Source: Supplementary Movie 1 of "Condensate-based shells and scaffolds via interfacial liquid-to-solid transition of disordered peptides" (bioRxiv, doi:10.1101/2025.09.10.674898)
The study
The authors work with CT45, a synthetic 45-amino-acid disordered peptide from the C-terminus of a tick salivary glycine-rich protein. They test how it behaves at interfaces between polar and nonpolar liquids. No cells are present.

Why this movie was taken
It probes the material state of the peptide inside water-in-oil-in-water double emulsion droplets made by microfluidics. Each droplet has a watery core (55 µM CT45, one part TAMRA-labelled to ten unlabelled, with 300 mM Na2HPO4) inside a thin layer of fluorinated oil. The droplets sit in a PDMS well in 300 mM Na2HPO4 with 1% Tween-20. The hypotonic trigger is the addition of twice the volume of salt-free solution. Left: bright-field, showing the droplets. Right: TAMRA-CT fluorescence (red), showing where the peptide is. The printed clock (h:min) runs from 00:00 to 16:50; the frame interval is not stated. Scale bar 200 µm.

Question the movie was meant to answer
What happens to the droplets, and to the distribution of labelled peptide in them, after the surrounding solution is made hypotonic?

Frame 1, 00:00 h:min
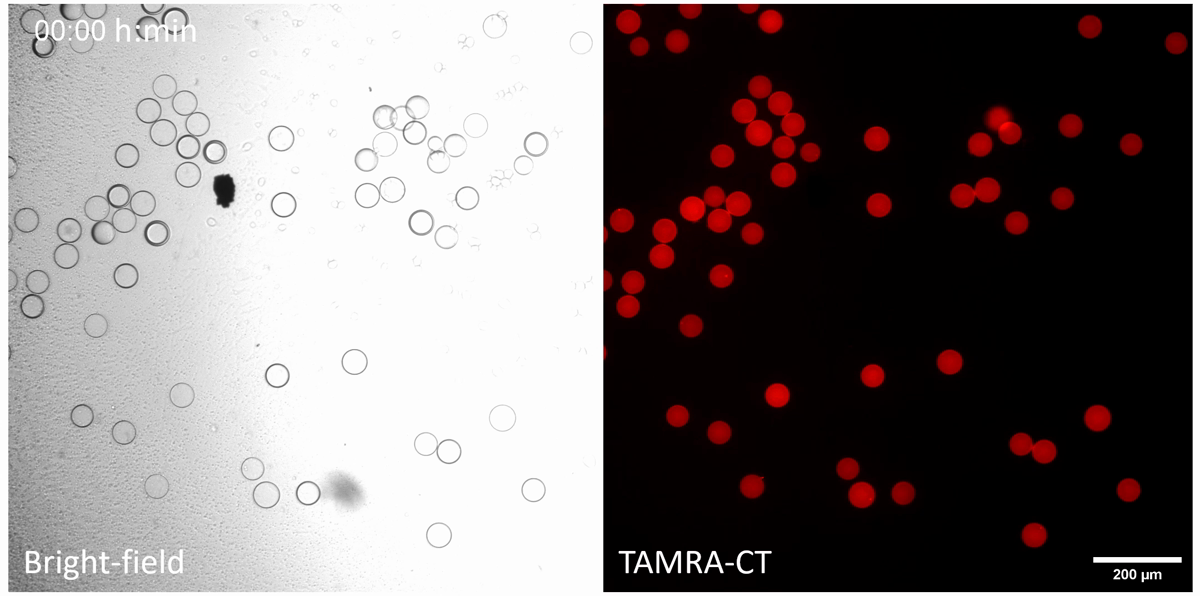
Each double emulsion droplet is a small osmometer: a watery core of CT45 in phosphate salt, wrapped in thin fluorinated oil. Water crosses such oil slowly, while salt and peptide are largely retained. The inner oil-water boundary also gives this disordered peptide a polar-nonpolar interface at which it could adsorb and, over hours, perhaps assemble. Tween-20 outside stabilises the outer oil surface.

Adding twice the volume of salt-free solution should cut external phosphate to about 100 mM against 300 mM inside, drawing water in, swelling the core and stretching the oil until it may fail. Rupture would then test material state: dissolved peptide should disperse, whereas a gelled or solid assembly should persist.

At 00:00 most cores are intact, round and about 55 µm across, and TAMRA-CT fills them as even discs. The discs are flatter from centre to edge than a uniformly filled ball should look, and some carry a faint brighter edge or small puncta, so part of the peptide probably already lines the interface. Blurred light and oil optics could contribute, and the share still dissolved cannot be read here. The dark surroundings show no detectable leakage. Several drops in the upper-right cluster lack TAMRA signal and are probably plain oil. The frame alone cannot show whether dilution has begun.

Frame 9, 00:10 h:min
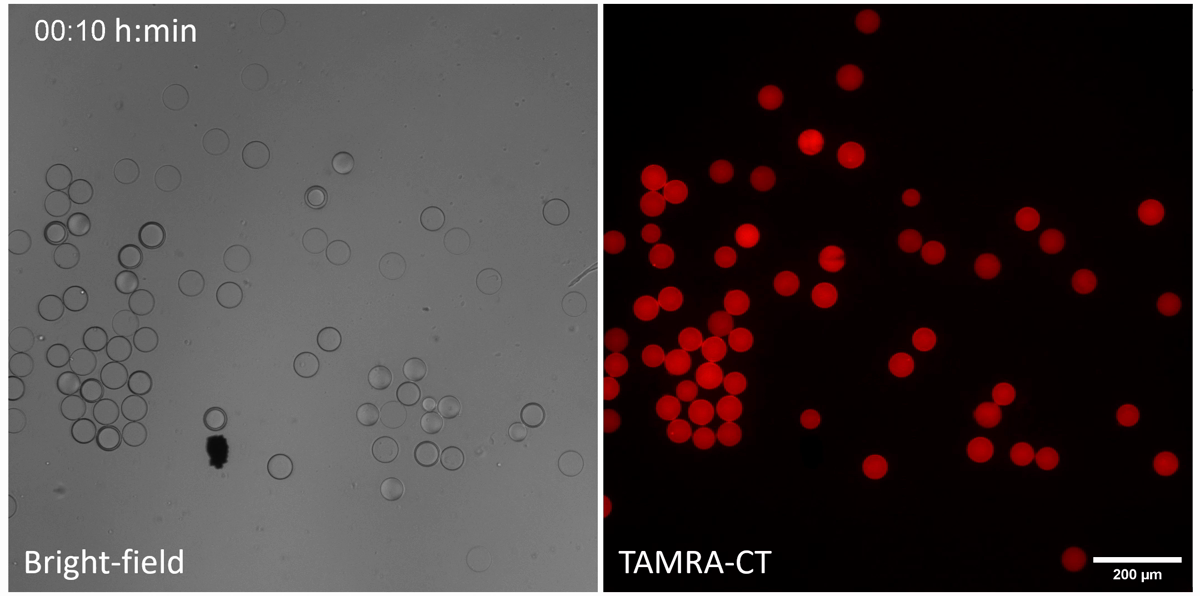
Ten minutes in, the cores still hold their peptide behind intact oil shells, but the CT45 layer has already begun to part in at least two droplets. The droplet beside the left cluster has a dark, sharp-edged band cut into its TAMRA-CT disc, and one in the upper pair is patchy. Dissolved peptide would not leave such a gap, so a cohesive film at the oil-water boundary is the likelier source. It may have been strained or torn by handling, or by the first slight stretch.

General swelling is still too small to detect: the droplets remain about 55 µm across, whereas full equilibration to one-third salt would triple core volume and widen them about 1.4-fold. Water entry is therefore probably limited by the oil. No peptide visibly leaks outside, and most other cores still look evenly filled.

The recognisable cluster and the dark debris have shifted together by about 600 µm, while some other droplets have regrouped. Addition of the dilute solution, or a stage move, probably explains this, so droplets missing from view need not have burst. Several lens-like drops in that cluster still lack TAMRA, which fits core-free oil.

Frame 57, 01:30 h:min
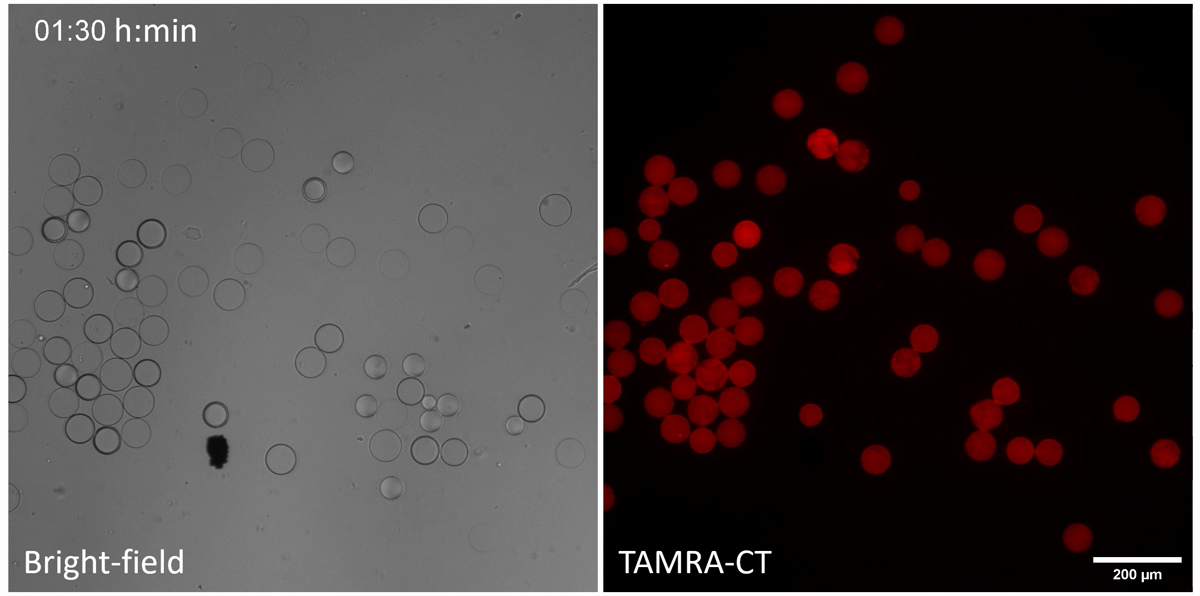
The cores are now taking up water, and part of the peptide is behaving like a film that cannot flow to fit the larger surface. Surviving droplets have widened by about 18% since 00:10, from 55 to 65 µm, which is about 1.65 times the volume and still short of the threefold limit. TAMRA-CT dims over each disc, but the total signal per droplet falls by only about 7%, so spreading and dilution explain most of the dimming and bleaching or leakage little. One thick-shelled core near the left cluster lags slightly, widening about 15%, as expected if more oil slows water entry. It was already the brightest at 00:10, so its brightness probably reflects more peptide. I see no rupture or clear leakage.

Patches and stripes divided by dark gaps now mark roughly a third of the droplets, spreading from the first few since about 00:20 and persisting. Dissolved peptide would even out within seconds across a core this small, so a cohesive interfacial layer of CT45 is probably tearing as its surface expands. Uneven oil could also shade the signal, but would not readily explain such jagged gaps. Finer cracks could be missed where the focus lies near the droplet equator.

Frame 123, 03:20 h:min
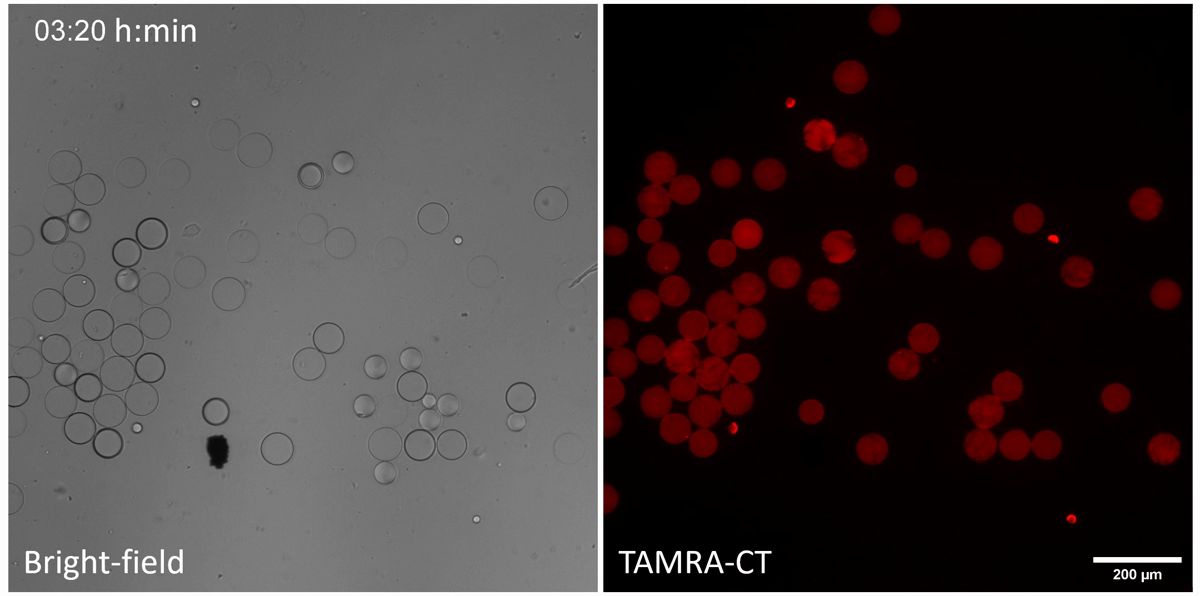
Osmotic swelling has now burst the weakest droplets, and their CT45 does not simply dissolve away. Four full-sized cores collapsed: one at the top of the field and one in the left cluster by 01:40, then two on the right by 02:50 and 03:00. Each left a bright TAMRA-CT clump, cap or ring about 20 µm across beside or around a small refractile bead, probably the retracted oil.

The first two remnants persist for at least 90 minutes in dilute salt, supporting a cohesive interfacial film that crumples onto the oil. Each remnant shows roughly a fifth to a quarter or a little more of the intact droplet's signal. That is a minimum, because its brightest parts saturate; the rest probably includes dissolved peptide that escaped and diluted below detection. The burst droplets had faint bright-field outlines, suggesting thin oil that fails sooner, though focus also affects contrast.

Survivors keep swelling, to about 70 µm, twice their volume at 00:10, and nearly half now show striped or patchy films. Total TAMRA-CT per intact droplet has fallen only about 10%, so their further dimming is still mainly spreading. Because bursting leaves small labelled remnants, the early TAMRA-free drops were more likely plain oil than droplets that had lost their cores.

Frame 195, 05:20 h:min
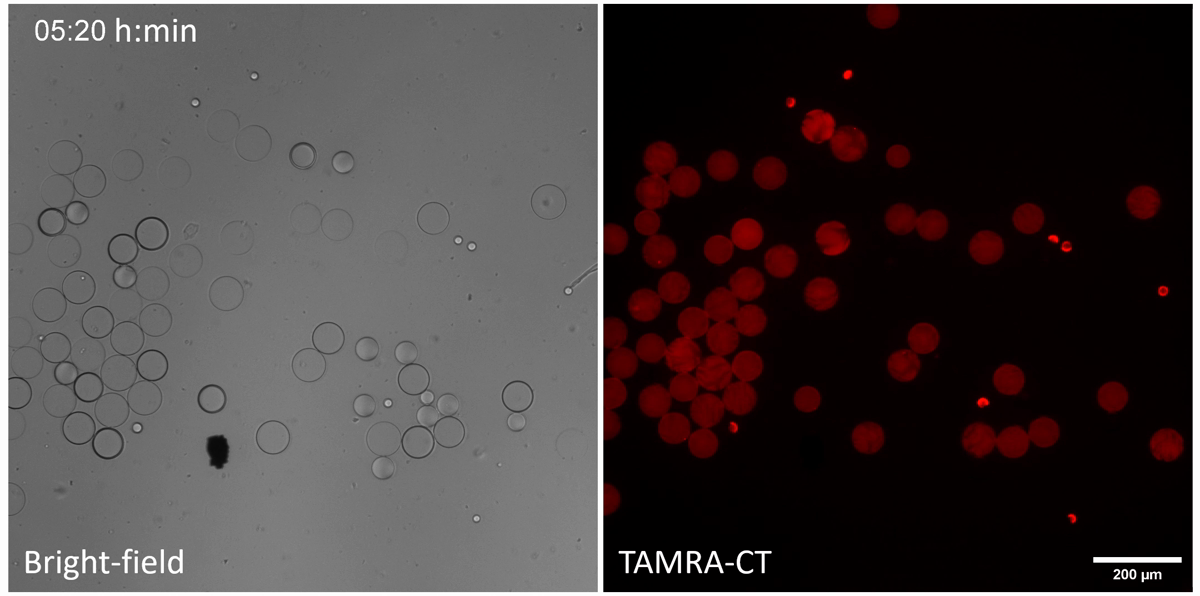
Thin-shelled droplets keep failing one at a time, and each sheds its core but keeps a peptide skin. Four more burst, first seen as remnants at 04:00, 04:30, 05:00 and 05:10, bringing the total to eight. All again had faint outlines, while dark-rimmed, probably thicker-shelled droplets survive. If each roughly 20 µm bead is the whole retracted shell, the oil was only a few hundred nanometres thick; osmotic swelling can thin the oil of other double emulsions to this range (PMC7231318). Thin oil seems to predispose a droplet to fail, but many equally faint droplets survive, so local flaws or chance probably set the moment.

Two of the four were mottled, but the other two looked nearly even and still left bright TAMRA-CT caps or rings, so an even disc can hide an interfacial film. A focal stack from the same study shows how: cracked shells look striped near the caps but smooth at the equator. Shrinking from about 70 to 20 µm cuts surface area roughly twelvefold, so a film crowded onto the oil would brighten sharply.

The oldest remnants have now lasted about 3.5 hours. Some dim by up to about a quarter, through slow loss, crumpling or turning, but none disappears. Patchy survivors keep their gaps, and over half now show them, both favouring a solid-like film. Survivors barely widen further, from about 70 to 72 µm.

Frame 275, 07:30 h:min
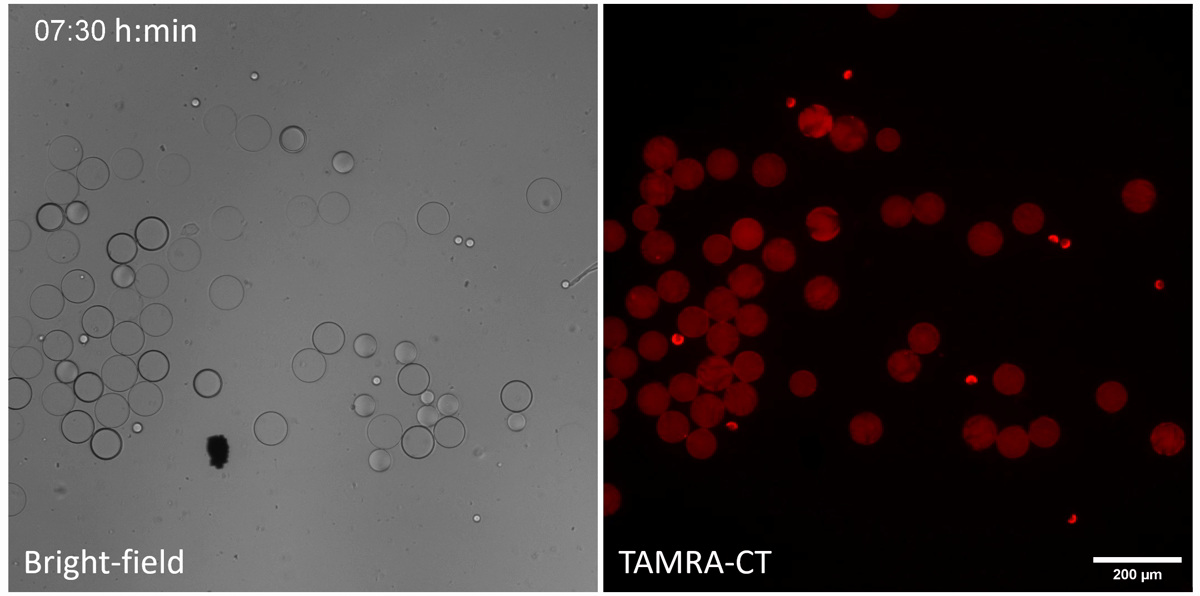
Osmotic failure has slowed sharply: only one more droplet loses its core in this interval, against four between 04:00 and 05:10, bringing the total to nine. The mottled droplet inside the left cluster bursts between 06:10 and 06:20, leaving a bright TAMRA-CT ring or cap around a bead about 20 µm across. Its tightly packed neighbours stay intact, so one rupture does not set off others.

Swelling is levelling off: survivors widen only from about 72 to 73.5 µm, which adds about 5% to their volume and takes them to about 2.4 times that at 00:10. The weakest shells may be used up, or the osmotic drive may be fading as salt and water equilibrate; both would slow the failures, and the movie cannot separate them. Many faint-outlined droplets still survive, consistent with flaws or chance as well as oil thickness.

Patchy survivors keep their sharp gaps while drifting or turning, and the oldest remnants have lasted over 5.5 hours. Both favour a solid-like CT45 film. The rightmost remnant is smaller and dimmer than when it formed, through further crumpling, rotation or some loss of peptide.

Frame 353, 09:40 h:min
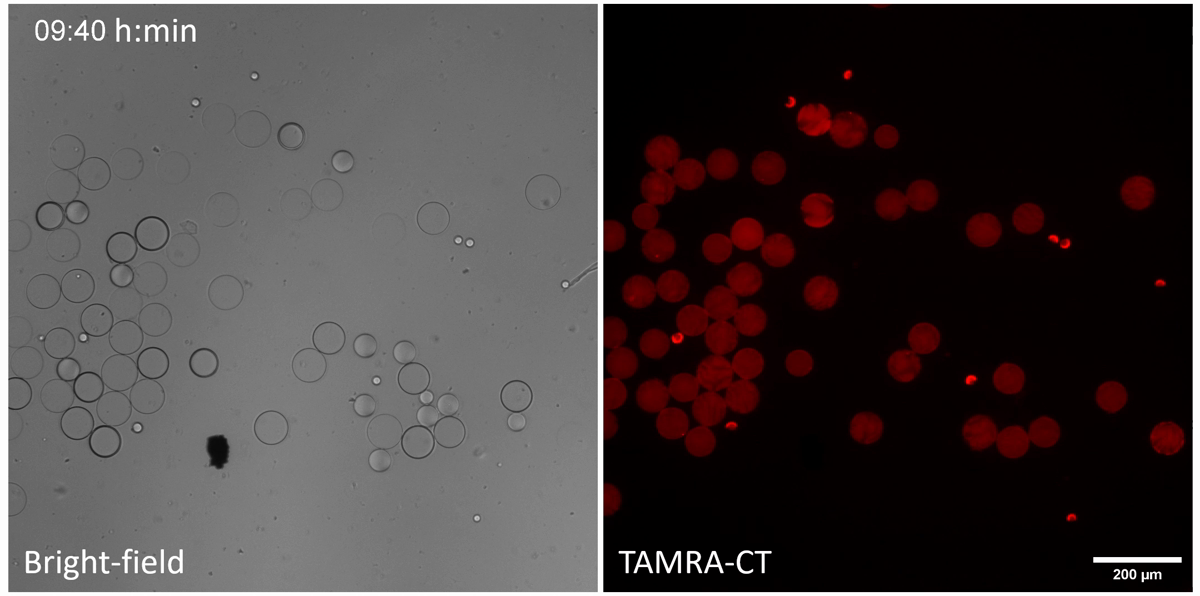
The system has reached a mechanical standstill. No droplet bursts in these two hours, the total stays at nine, and no core has failed since about 06:20. The survivors, about 74 µm across, neither widen nor dim noticeably. From 55 µm at 00:10 that is about 2.4 times the original volume, approaching the threefold limit, so the osmotic drive is probably nearly spent; leakage of salt or resistance from the CT45 film could also stop swelling short of that limit. The total TAMRA-CT signal per intact droplet is still about nine-tenths of its value at 00:10, so the earlier dimming came mainly from stretching and dilution, with little bleaching or leakage.

The strongly patchy droplet beside the left cluster drifts, and its dark gap swings to a new orientation while staying sharp, as if a torn shell were turning as one piece. A fluid layer should have closed that gap over these hours. All nine remnants stay bright and compact, the oldest for about eight hours, which again favours a cohesive, solid-like film.

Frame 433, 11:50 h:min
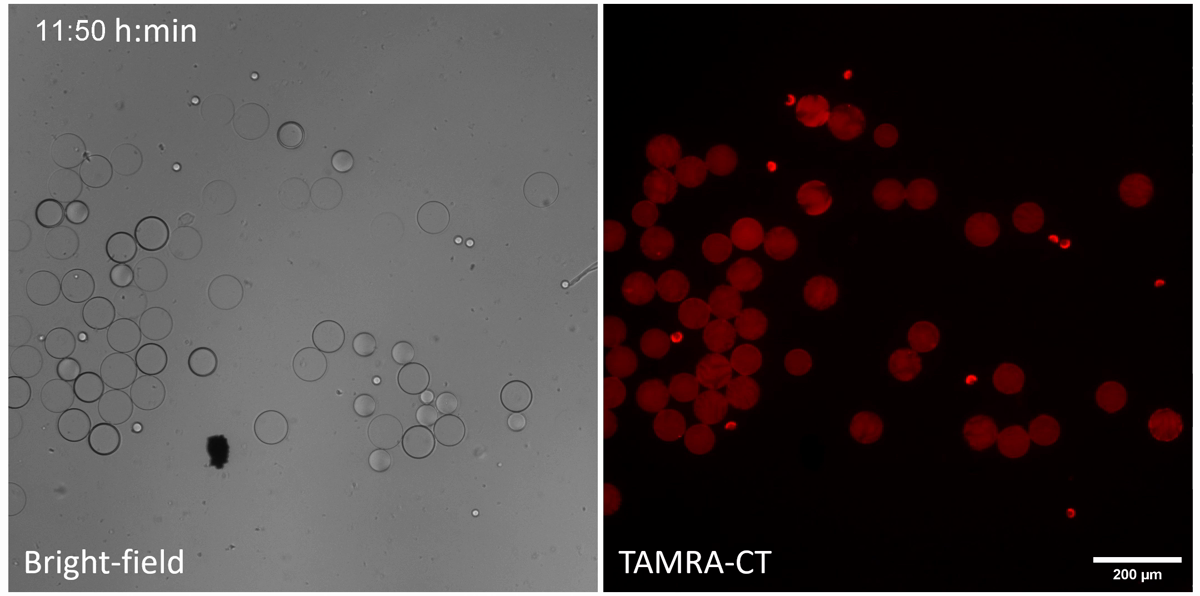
The standstill was only a lull: one more oil shell fails between 10:40 and 10:50, the first in more than four hours, bringing the total to ten. This lone, faint-outlined droplet above the left cluster showed no measurable swelling beforehand, so a sudden rise in osmotic stretch is an unlikely trigger. More probably, an already stretched oil film thinned slowly by drainage or oil loss, or ruptured by chance at a weak spot.

Its TAMRA-CT disc was nearly even, yet the collapse left a bright, compact clump at a bead about 20 µm across, with at least a third of the droplet's earlier signal. This again suggests that the even disc hid an interfacial CT45 film, which gathered onto the retracting oil. The clump stays compact for the next hour and dims only by roughly a tenth, with no visible cloud of escaping peptide. The oldest remnants have now lasted about ten hours.

Survivors neither widen nor dim clearly, and the strongly patchy shell turns further without its gaps healing, consistent with a solid-like film.

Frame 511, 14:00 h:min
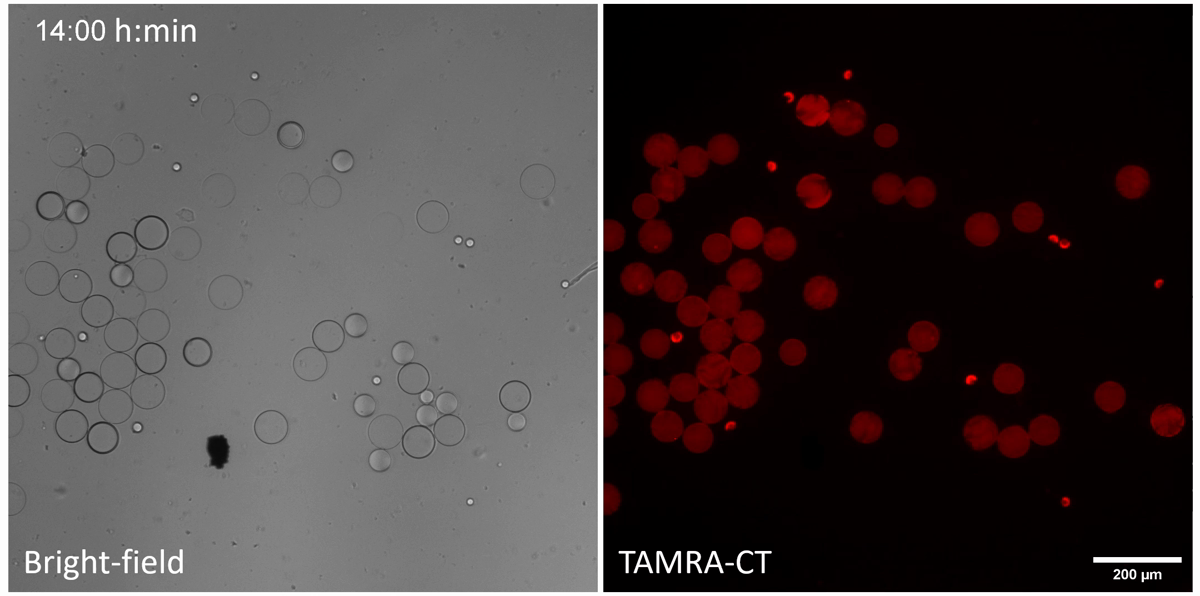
The system is at rest again: no oil shell fails in these 130 minutes, the total stays at ten, and the surviving cores neither swell nor dim clearly. The late rupture near 11:00 therefore did not begin a new wave, which fits rare, independent failures of already stretched oil better than renewed osmotic pressure.

All ten CT45 remnants remain bright, the oldest now about 12 hours in dilute salt. The crescent beside the patchy upper pair is informative, because its TAMRA-CT still covers only part of its oil bead. A freely spreading peptide layer should coat the bead evenly, so this one is probably a crumpled, solid-like film. A liquid cap that only partly wets oil could also keep this shape, but would not readily explain the jagged gaps in survivors.

The strongly patchy shell beside the left cluster, and probably the patchy one farthest right, show their gaps at new angles with the edges still sharp. Slow turning of a cohesive film explains this better than peptide flowing.

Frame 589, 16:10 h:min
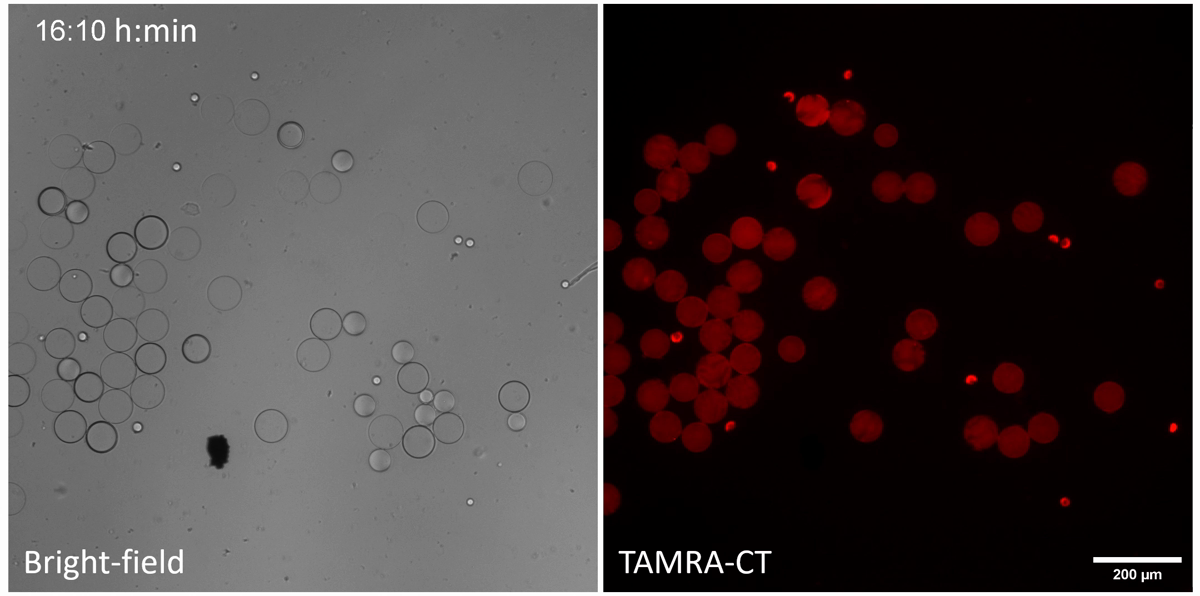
Another stretched oil shell has failed, and this time a visibly patchy CT45 film goes straight into a remnant. The strongly mottled droplet farthest right keeps its patches and shows no clear swelling until 15:20. By 15:50 its roughly 75 µm disc is gone, leaving one bright TAMRA-CT clump about 15-20 µm long near where it sat. This brings the total to eleven, almost five hours after the previous rupture, and again looks like isolated failure of aged oil.

The droplet had kept its core for hours despite the gaps in its peptide layer, so the oil was probably the main barrier and the torn film did not seal it. When the oil retracted, the separate patches ended up together, probably swept onto the shrinking oil. The clump persists at 16:10 with no visible peptide cloud, although escaping dissolved peptide could be missed between frames.

The oldest remnants have lasted over 14 hours, and the other patchy shells remain unhealed, so the case for a cohesive, solid-like film holds.

